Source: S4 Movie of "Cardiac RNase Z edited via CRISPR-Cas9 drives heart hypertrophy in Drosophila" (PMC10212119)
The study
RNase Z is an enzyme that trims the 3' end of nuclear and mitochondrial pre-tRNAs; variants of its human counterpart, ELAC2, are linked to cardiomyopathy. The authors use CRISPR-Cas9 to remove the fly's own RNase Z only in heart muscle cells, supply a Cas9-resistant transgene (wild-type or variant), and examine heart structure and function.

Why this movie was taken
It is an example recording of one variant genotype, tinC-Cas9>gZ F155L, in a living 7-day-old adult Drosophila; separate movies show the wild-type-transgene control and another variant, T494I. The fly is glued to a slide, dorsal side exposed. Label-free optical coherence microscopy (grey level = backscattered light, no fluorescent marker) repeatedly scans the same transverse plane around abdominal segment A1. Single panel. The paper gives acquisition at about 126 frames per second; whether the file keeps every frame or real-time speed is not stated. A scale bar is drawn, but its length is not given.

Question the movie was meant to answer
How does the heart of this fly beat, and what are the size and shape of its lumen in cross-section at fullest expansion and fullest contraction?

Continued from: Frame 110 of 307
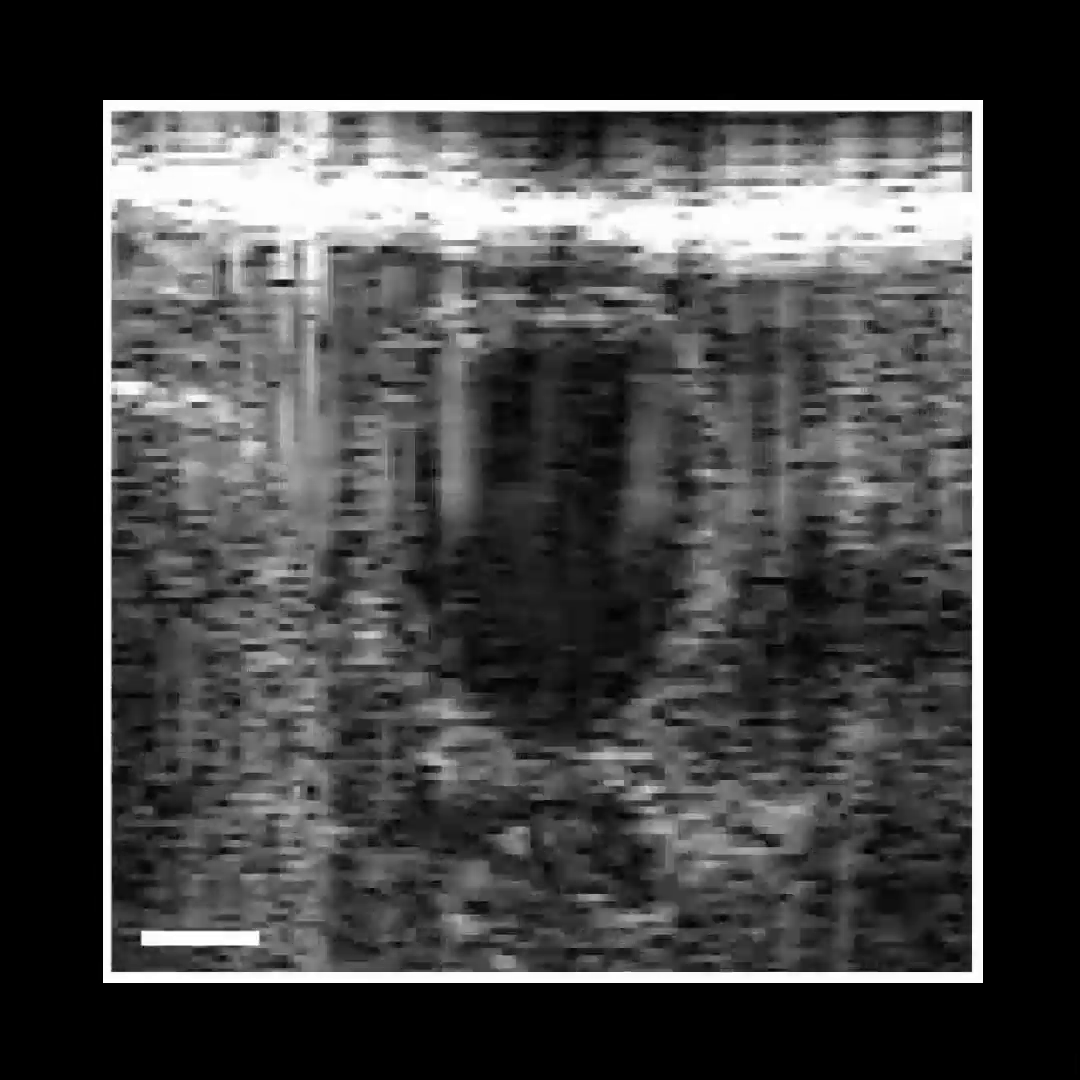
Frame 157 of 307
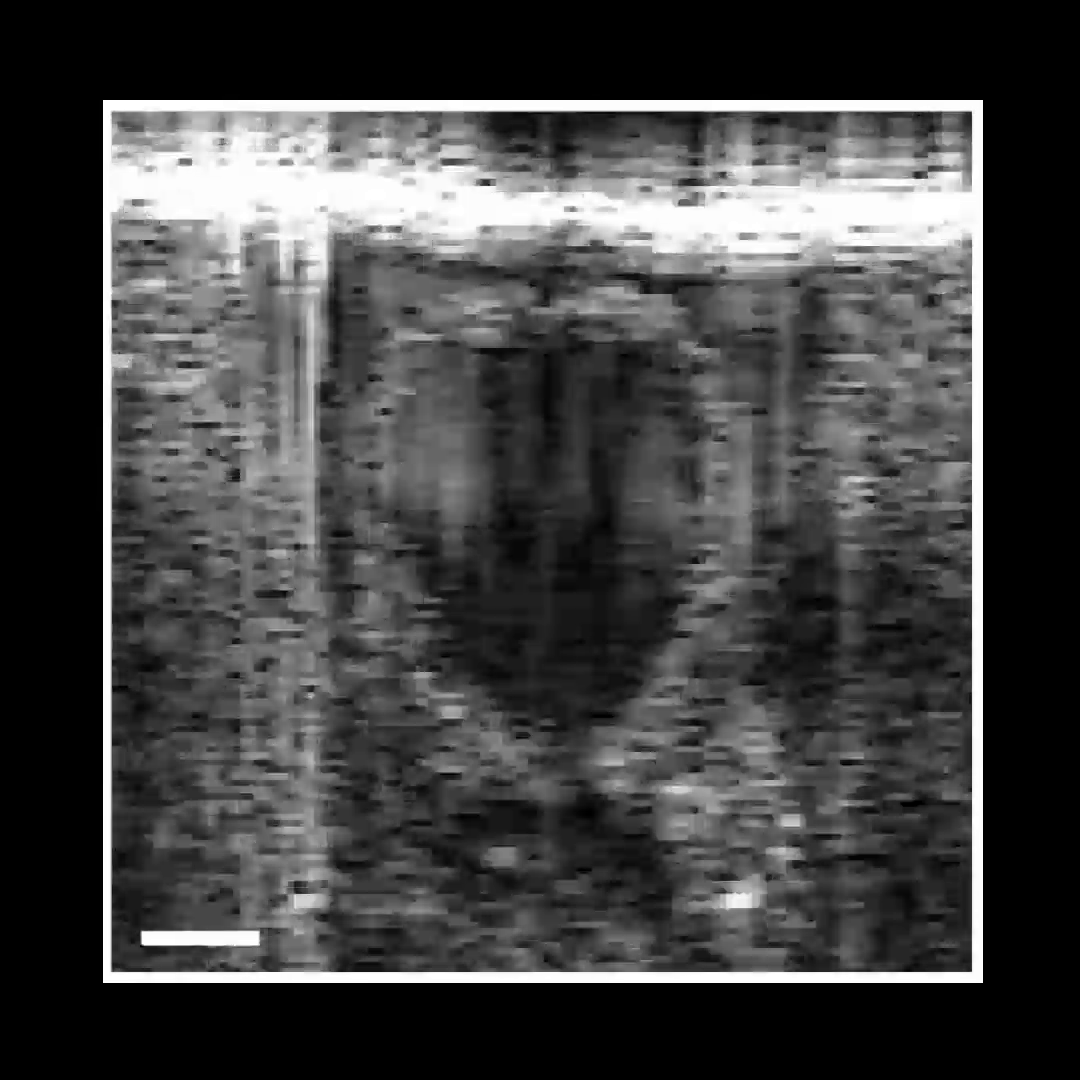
The heart keeps the same beat after roughly eight or nine more cycles, still five to six frames each, with no sign of fatigue, pauses or progressive dilation. The cardiomyocytes are now well into contraction, with roughly three-quarters of this beat's emptying done: the lumen is about as deep as in frame 110, with fuller dorsal flanks, and the wall shows as scattering bands converging on the ventral tip. From the smallest lumen before this beat to its fullest, depth changes by about a third and width by about two-fifths, so the cross-section more than halves at contraction, close to my last estimate.

This beat shows depth leading width in filling too: one step after the smallest lumen, depth has regained about half of its range but width less than a third. Depth also peaked first; the ventral tip then rose while the flanks held their spread. Perhaps the ventral wall shortens first, lateral tethers or hemolymph hold the flanks out, or contraction arrives from neighbouring segments; one plane cannot separate these.

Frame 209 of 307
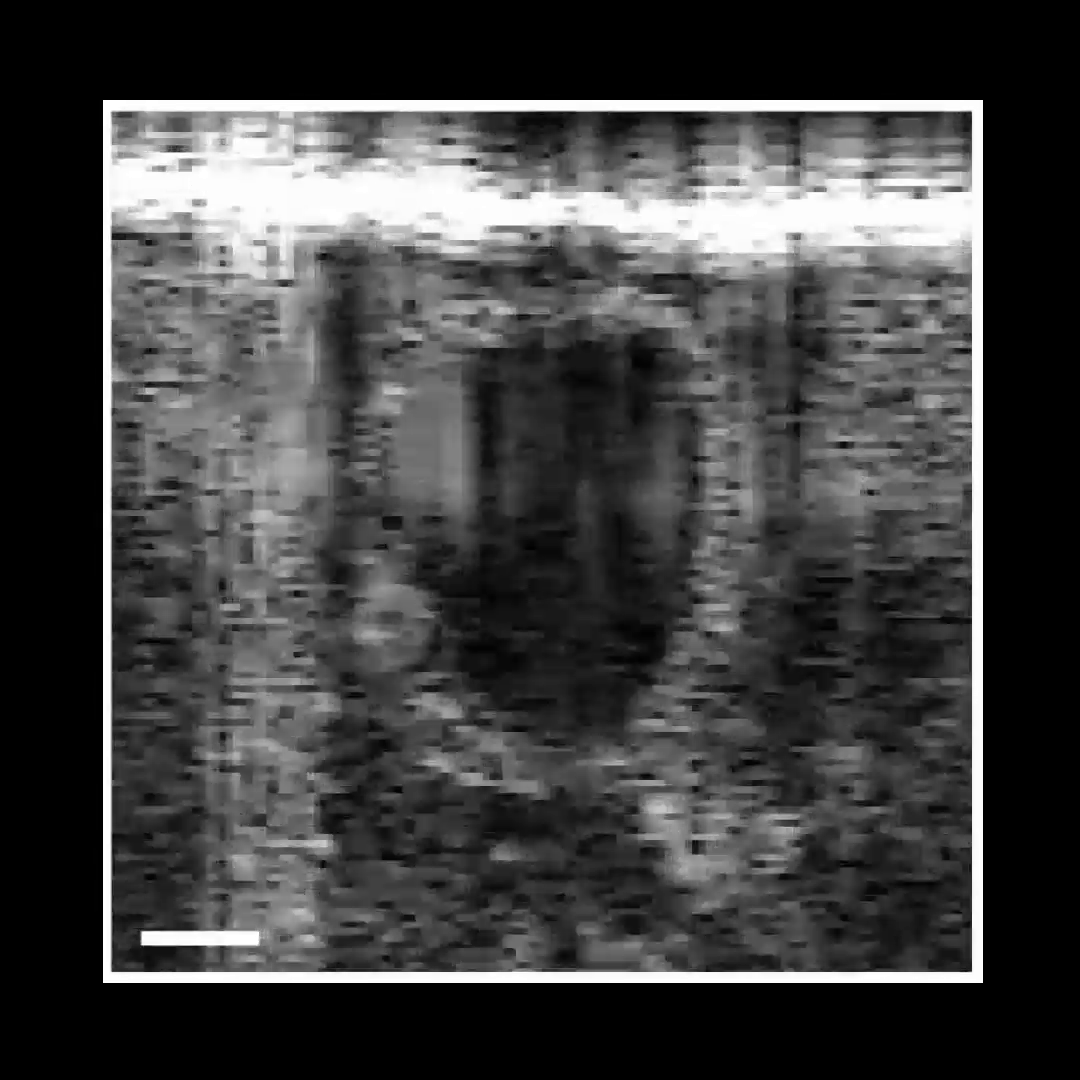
The F155L heart keeps its established rhythm after roughly nine more cycles, with no visible dilation or loss of wall motion. Beats run to six or seven frames for a few cycles soon after frame 157 and then return to five or six, a small drift in pacing. Its cardiomyocytes are well into shortening: the lumen is about as deep and as wide as at frame 157, with a blunt tip. From the smallest lumen of the latest cycle to the fullest, depth differs by a third and width by nearly half, so the cross-section again changes by more than half. With so few frames per beat, small differences between cycles are not evidence of stronger or weaker beating.

The ventral tip again descends first as a point, and the flanks spread one step later. This time it holds its depth while they spread, which incoming hemolymph pushing the compliant sides outward would explain.

A round profile beside one ventral flank appears in this frame. The same place showed only an irregular wall band in earlier contractions, so it is more likely chance speckle than a pericardial cell.

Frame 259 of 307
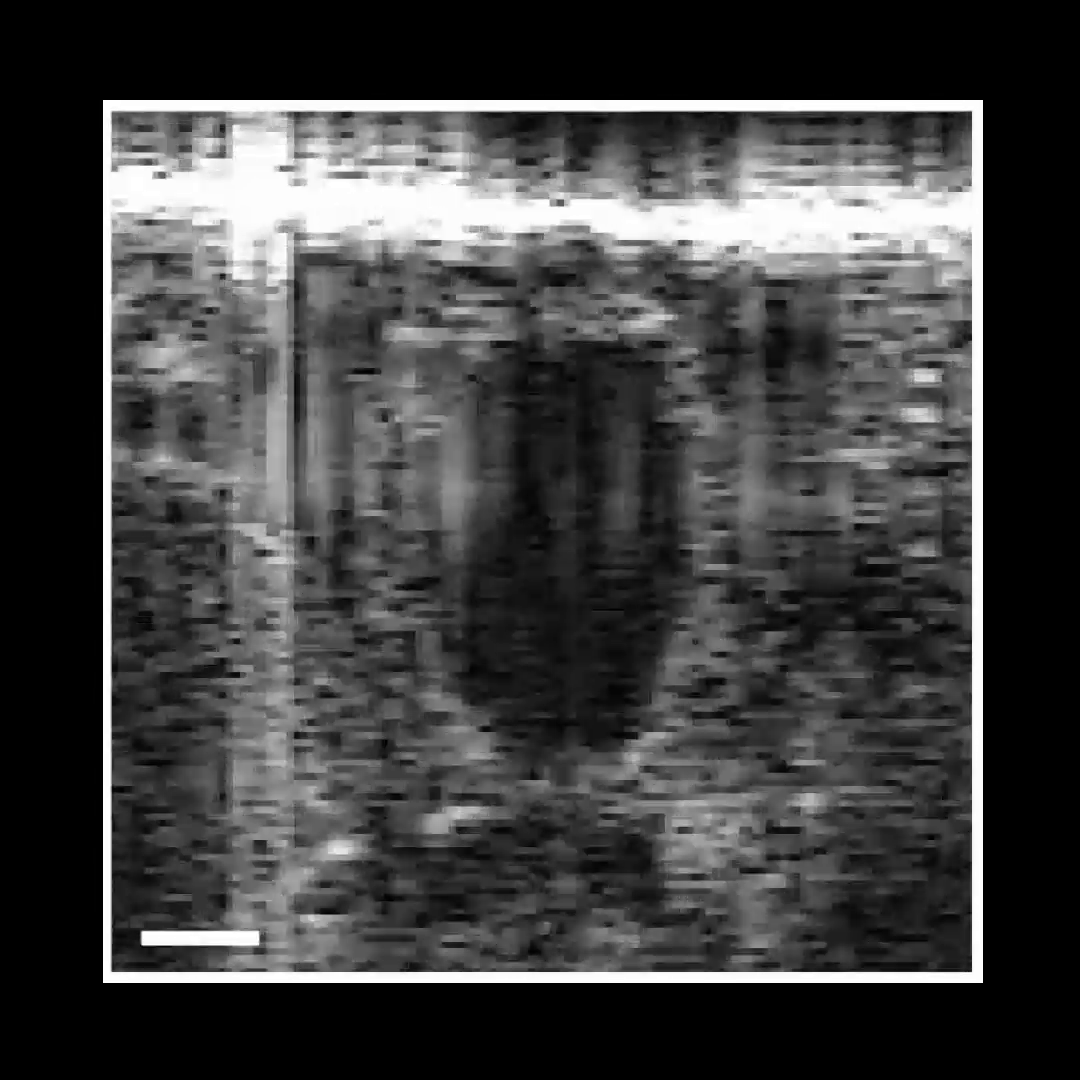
The F155L heart pauses once in this interval. After roughly five normal beats it refills by frame 240 and then stays fully relaxed until about frame 245, its walls almost still, before emptying again; that cycle lasts about ten frames instead of five to six. The held lumen reaches the largest cross-section so far, about a tenth above the usual filling. Probably one pacemaker impulse was late or failed to spread; a switch in beat direction is also possible, since adult fly hearts periodically reverse and occasionally pause at full relaxation (PMC5362267). This single plane cannot tell these apart, and one pause is no proof of a variant effect.

Beating then resumes at the old rate and over nearly the same range. The current frame is near the end of emptying, slightly wider than the smallest lumen of this cycle. From fullest to smallest, depth falls by just over a quarter and width by about two-fifths, so the cross-section falls by more than half.

In the latest beat the ventral tip rises slightly while the lower flanks are still spreading, perhaps because the ventral wall is already regaining tension. Narrowing then comes late, mostly in the last step, probably as circumferential tension overcomes the pressure of the hemolymph still inside.

The round profile beside the ventral flank is no longer distinct, which again favours speckle.

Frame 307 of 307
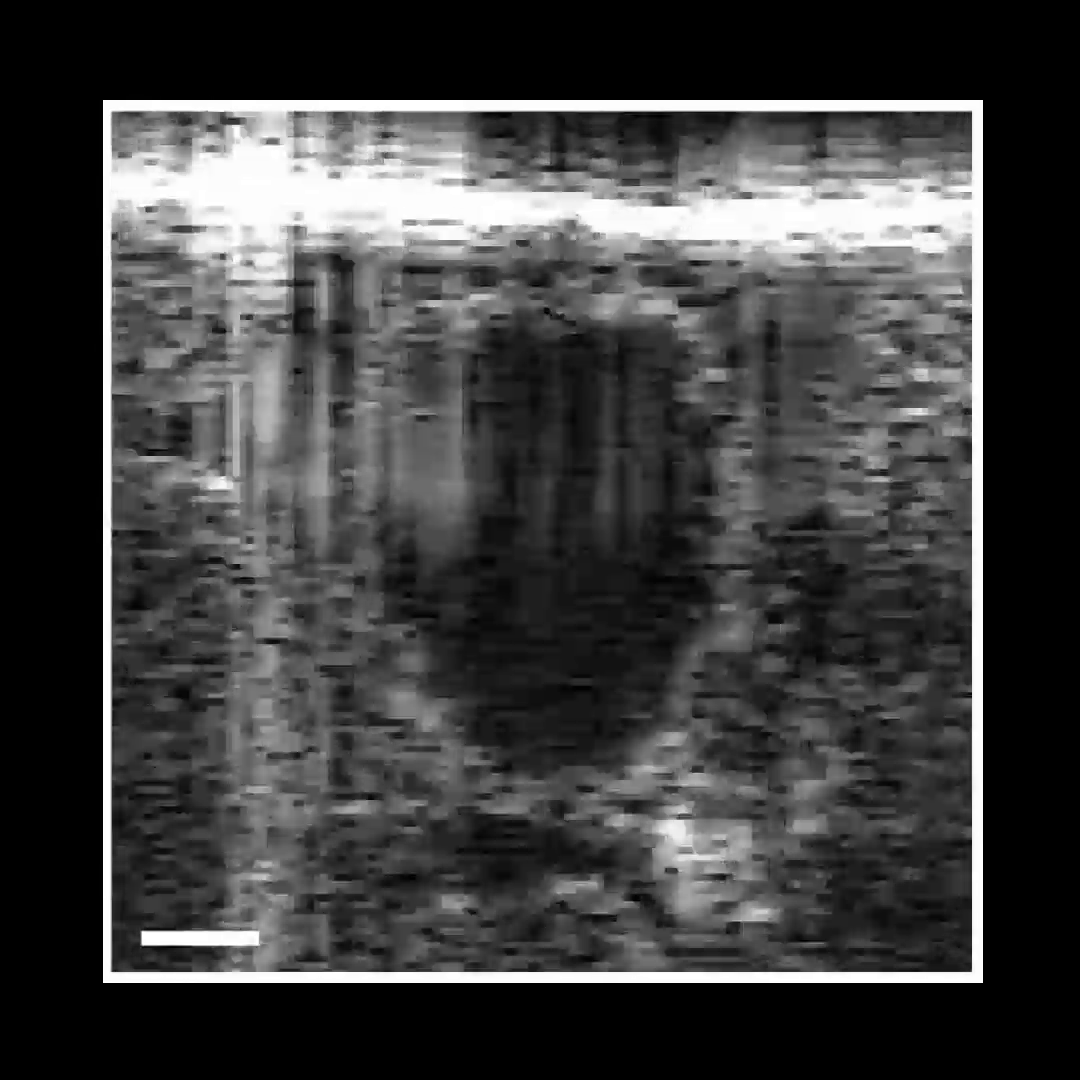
The F155L heart ends the recording in early contraction, its regular rhythm restored for eight or nine beats since frame 259 and roughly 55 beats completed overall. From fullest filling, one frame step has removed about a fifth of the lumen's depth but only about a tenth of its greatest width. Its dorsal and ventral walls have moved inward, while the flanks remain fairly spread. During refilling, the chamber was clearly deeper yet hardly wider than now, so the lag in width persists; probably circumferential tension overcomes the filled, tethered flanks late.

The ventral tip again rose a little as the flanks completed their spread, as it did near frame 259 but not near frame 209. The tip reaching its limit before the flanks is therefore usual, though sparse sampling can miss it.

Fullest, the lumen is a broad shield about four and a half scale bars deep and just over three wide; smallest, it is a narrow, open oval about three by two. This reduction of 55 to 60% in cross-section shows F155L muscle still relaxes and contracts substantially. Whether it is dilated or weakened needs the wild-type-transgene control.

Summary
The fly heart is a muscular tube whose circumferential myofibrils shorten to expel hemolymph; matrix recoil and suspending muscles probably help it refill. This work depends heavily on mitochondrial ATP, and so on tRNAs trimmed by RNase Z; here the cardiomyocytes rely on the F155L enzyme. The movie opens near full contraction. The chamber filled over frames 1–4, began emptying by frame 5 and narrowed strongly by frame 6. It then repeated this about every five to six frames, for roughly 55 beats by frame 307. The rhythm broke once: from about frame 240 to 245 the heart stayed fully relaxed with its walls almost still, stretching that cycle to about ten frames, then resumed its old rate. Each beat began mainly dorsoventrally, with narrowing following. The smallest lumen stayed open and of similar size throughout, and filling rose by only about 5% after frame 160, so neither progressive dilation nor fatigue was evident.

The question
Mostly answered for this fly. The heart beats regularly apart from one pause, and it relaxes and shortens substantially. At fullest expansion the lumen is a broad, ventrally tapered shield about four and a half scale bars deep and just over three wide; the pause holds it at its largest, about a tenth above usual in area. At fullest contraction, as at frame 57, it is a narrow, open oval about three by two. Depth falls by about 30%, width by about two-fifths and area by 55–60%. The unlabelled bar prevents absolute sizes, and shape assumes equal depth and width scaling. Frame timing is uncertain: 126 per second would imply about 23 Hz, against roughly 6.5 Hz reported in one-day-old control adults (PMC4565115). In the wild-type-transgene example, the lumen is rounder, fills to a similar area if the bars are equal, and loses about 70% of it, so F155L here leaves about half as much again at peak contraction. That suggests weaker emptying, but it is one fly against one, in planes that may differ. In earlier work on flies carrying F155L throughout the body, adult heart lumens were enlarged and fractional shortening fell by 17% (PMC8419712).

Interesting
1. The heart skipped roughly one beat's time around frames 240–245 while fully relaxed. A late or failed pacemaker impulse, a conduction block or a reversal of beat direction could do this; occasional pauses at full relaxation are also reported in intact flies (PMC5362267). I am confident of the pause, not its cause or any link to F155L. Longer recordings along the tube, in many flies of each genotype, would test both.

2. Depth leads width: at similar depths the chamber is about 30% wider while emptying than while refilling. Lateral tethers, incoming hemolymph or contraction arriving from neighbouring segments could cause this. I am confident of the lag, not its cause. Full-rate imaging of several planes, with alary muscles cut or silenced, would test it.

3. Scattering bands around the lumen become more distinct during contraction and fade at fullest filling. Probably cardiomyocytes thicken at nearly constant volume, but speckle hides the outer wall and changing scatter could mimic this. Confidence is moderate; imaging fluorescently labelled cardiomyocyte membranes during beating would settle it.

